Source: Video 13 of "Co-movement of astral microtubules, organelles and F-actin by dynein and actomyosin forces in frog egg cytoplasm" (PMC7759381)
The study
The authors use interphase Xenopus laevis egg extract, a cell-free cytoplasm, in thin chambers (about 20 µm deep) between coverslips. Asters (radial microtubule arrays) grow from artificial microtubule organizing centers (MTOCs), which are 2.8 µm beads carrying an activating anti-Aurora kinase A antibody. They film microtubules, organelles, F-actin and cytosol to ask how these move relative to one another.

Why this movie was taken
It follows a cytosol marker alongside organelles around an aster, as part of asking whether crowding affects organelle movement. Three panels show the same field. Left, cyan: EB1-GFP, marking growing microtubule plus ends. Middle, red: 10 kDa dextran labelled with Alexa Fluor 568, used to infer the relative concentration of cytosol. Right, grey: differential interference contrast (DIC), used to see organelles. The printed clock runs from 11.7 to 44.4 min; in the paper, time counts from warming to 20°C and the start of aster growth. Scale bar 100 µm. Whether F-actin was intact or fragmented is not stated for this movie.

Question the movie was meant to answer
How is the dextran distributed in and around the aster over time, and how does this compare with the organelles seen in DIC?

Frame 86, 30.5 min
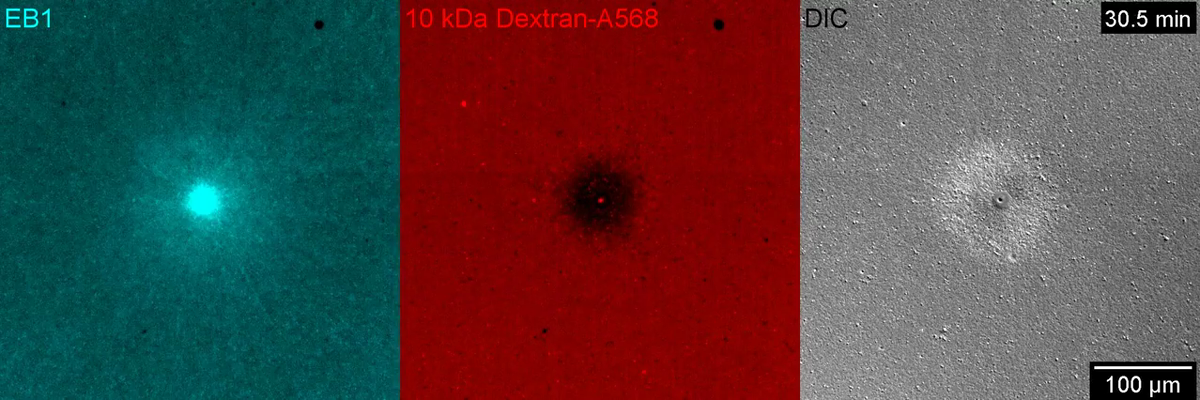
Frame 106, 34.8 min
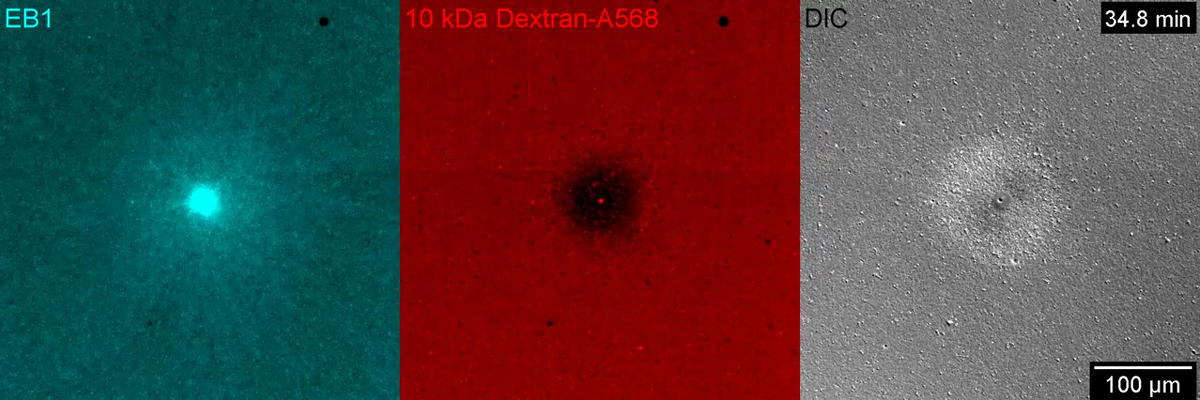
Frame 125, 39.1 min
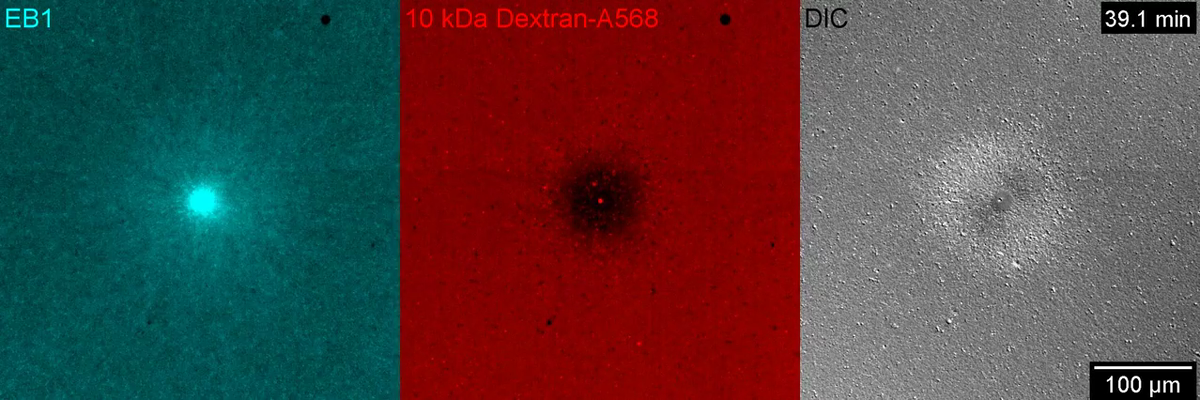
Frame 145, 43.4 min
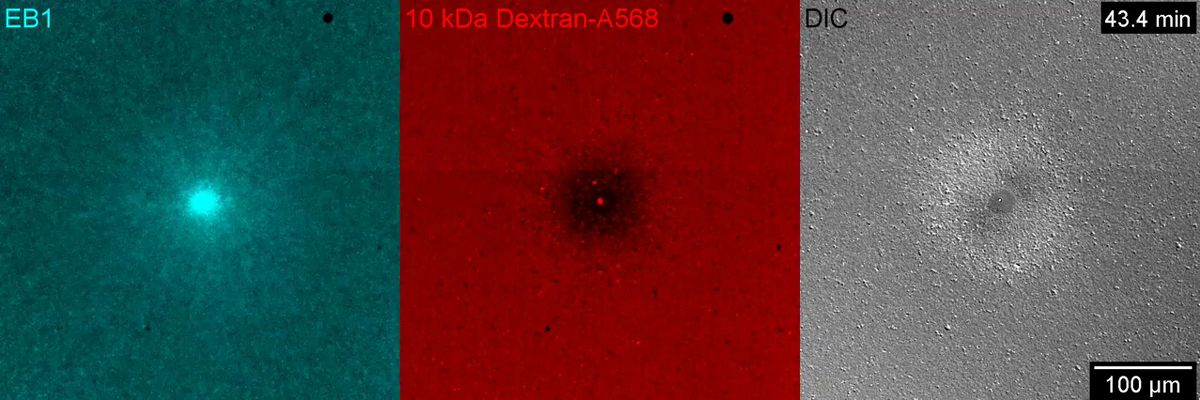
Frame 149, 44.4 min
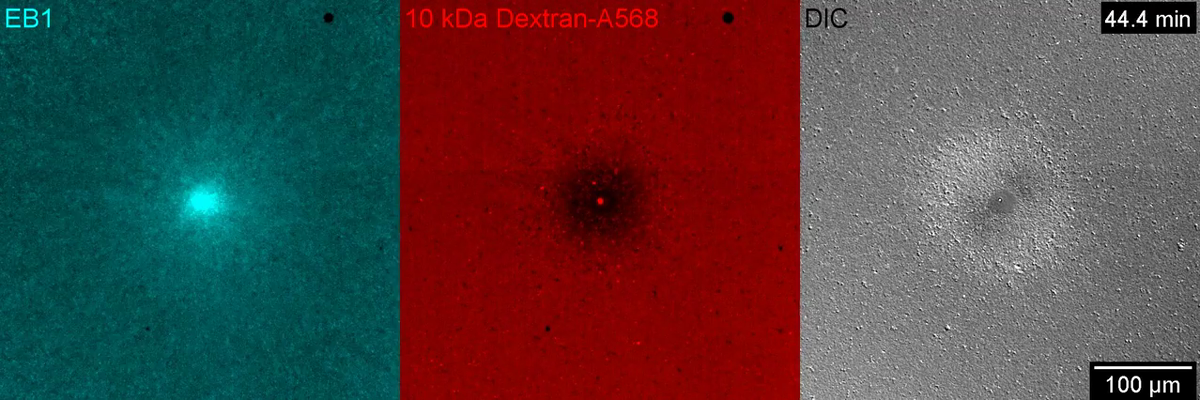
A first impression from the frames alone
Packed organelles reverse and spread outward, apparently speeding up, while plus ends keep growing. Seen: after about 30 min the DIC granules nearest the bead stop, then creep outward on all sides. The granule zone widens and dextran in the middle partly returns, while EB1 comets and a spiky EB1 core persist, so the aster has not collapsed. Outward speed was read as a few tenths of a µm/min near 30 min, about 0.5 near 35-39 min and 0.8-0.9 near 43 min. Inference: simple elastic recoil of a compressed mass should slow with time. Acceleration fits gradual loss of an inward holding force better (for example falling dynein activity), or rising outward drive from plus-end motors or swelling. The background describes accumulation only and does not explain a reversal.

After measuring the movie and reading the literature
Packed organelles around one aster spread outward
In one film of frog egg cytoplasm, organelles packed around the centre of a microtubule star stopped at about 27 minutes and then crept outward on all sides, gaining speed until the film ended at 44 minutes, for a reason not yet tested.

What is missing comes first. This is one aster in one film. No inhibitor, microtubule label or second long film could be used to test cause, and the only other movie that runs past 27 min (Video 3, to 35 min) shows no spreading, though it is coarse and its asters are crowded.

Dynein hauls organelles toward the centre of an aster, and the source paper describes them accumulating and then mostly halting. Here the halt is not the end. I removed duplicated frames and measured granule movement in DIC by particle image velocimetry. Near 20 min organelles 70-110 µm from the bead flow inward at 3-4 µm/min. Near 27 min the inner zone turns round. At 40-55 µm the outward speed is 0.24, 0.55, 0.66, 0.69, 0.87 and 1.01 µm/min from 29 to 42 min; at 55-70 µm it goes from -0.15 to 1.02. From about 33 min, 8 of 8 sectors point outward. The turning radius travels to 90-110 µm by 40 min as inflow dies. Synthetic dilations are recovered and blurring gives zero.

Some measurements are weaker. Single-granule tracks confirm outward motion at 30-70 µm but not acceleration, and read about zero closest to the bead. The late slope touches zero in 2 of 4 distance bins. The far field drifts slightly outward at the end. Continued plus-end growth cannot be shown at 20-second sampling.

Dextran returns to the inner 30 µm while exclusion spreads outward, so the centre is diluted, although total exclusion still rises. EB1 near the bead falls mostly between 17 and 30 min, before or as granules reverse.

The favoured reading, slightly under even odds, is relaxation of a compacted mass as inward loading and central microtubule density decline. This is a correlation. Continued acceleration after inflow reaches zero is awkward for it and leaves room for outward sliding or expansion of the microtubule gel. Plus-end motors are less likely, but the paper's dynein-blocked movie ends before 10 min.

The figure from this experiment says F-actin was fragmented and plots only 11.7-18.3 min. I found no mention of the reversal in the figures and passages read. The nearest other paper, dynein-driven contraction of stabilised microtubule networks to a steric limit, does not describe re-expansion in the passages read. What is left as new is the outward spread itself, in this one aster. Extract ageing or light damage remain possible mundane causes.

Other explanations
1. Outward sliding or expansion of the microtubule gel carrying braked organelles (about 25%). For: the paper reports outward sliding of tubulin speckles (~3 µm/min) and co-movement; speed rises with radius to ~60 µm. Against: sliding should have acted earlier, when this zone moved in or stood still. Not testable: no tubulin channel, EB1 too sparse in time.

2. Plus-end motors gaining on dynein (about 10%). For: acceleration. Against: with dynein blocked the paper saw organelles move neither in nor out, though that movie ends at 9.6 min, so it does not test late times.

3. Swelling (about 8%). Swelling of organelles should keep dextran out, but dextran returns inside 30 µm. Against my rejection: total dextran deficit keeps rising, which organelle swelling at larger radius could contribute to. Swelling of the network by cytosol entry is kinematically the same as relaxation and is not excluded.

4. Chamber, evaporation, focus or magnification (about 8%). For: bead DIC appearance changes late and the far field drifts slightly outward at the end. Against: blur null ~0; uniform dilation matching the centre would give ~3 µm/min at 165 µm versus 0.2-0.4 measured; inward and outward flow coexist at 30 min.

5. Push by the smooth granule-free disc growing at the bead (radius ~8 to ~12 µm by eye; 5.2 to 7.3 µm by segmentation): area conservation gives under 1 µm at r 50 µm, against several µm measured (about 2%).

Phototoxicity or extract ageing could lie upstream of 1-3 or of the favoured account; untested.

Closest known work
PMC7759381 (source, opened): nearest. Same movie; inward burst, slowing, halt, dextran exclusion, outward co-movement in moving asters. Left as new: the halt in this one isolated aster is followed by outward spread.

PMC4764591 (passages opened): nearest mechanism. Dynein contracts taxol-stabilised microtubule networks in Xenopus oocyte extract to a density set by balance with steric repulsion. Differs: contraction saturates; both stress terms scale with motors, so motor loss alone predicts no re-expansion, which counts against a simple form of my account. No reversal in passages read.

PMC13640693 (preprint, passages opened): cytoplasm as composite gel with actomyosin-driven flows away from the midplane, disrupted by F-actin loss. Differs: here F-actin is labelled fragmented and spread is around one bead in all sectors.

PMC9508076 (passages opened): extracts organise into organelle-rich units over 20-60 min; no late spread in passages read.

PMC10662051 (not opened, abstract only): single vesicles with dynein and kinesin reverse direction.

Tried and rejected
Widening as mere addition of granules at the rim: rejected, the material itself moves out (PIV; tracks).
Magnification, blur or drift as main cause: disfavoured; a small late far-field outward drift remains unexplained.
Bead-side disc as pusher: too small.
Organelle swelling: disfavoured in the inner 30 µm, not fully excluded outside.
Dextran mass balance as a closed-system test: failed, the total keeps rising.
Acceleration from single-granule tracks: tried, not shown.
EB1 comet tracking: 20 s sampling too coarse; speckle correlation inconclusive.
Replication in Video 3: no spread seen, resolution low.

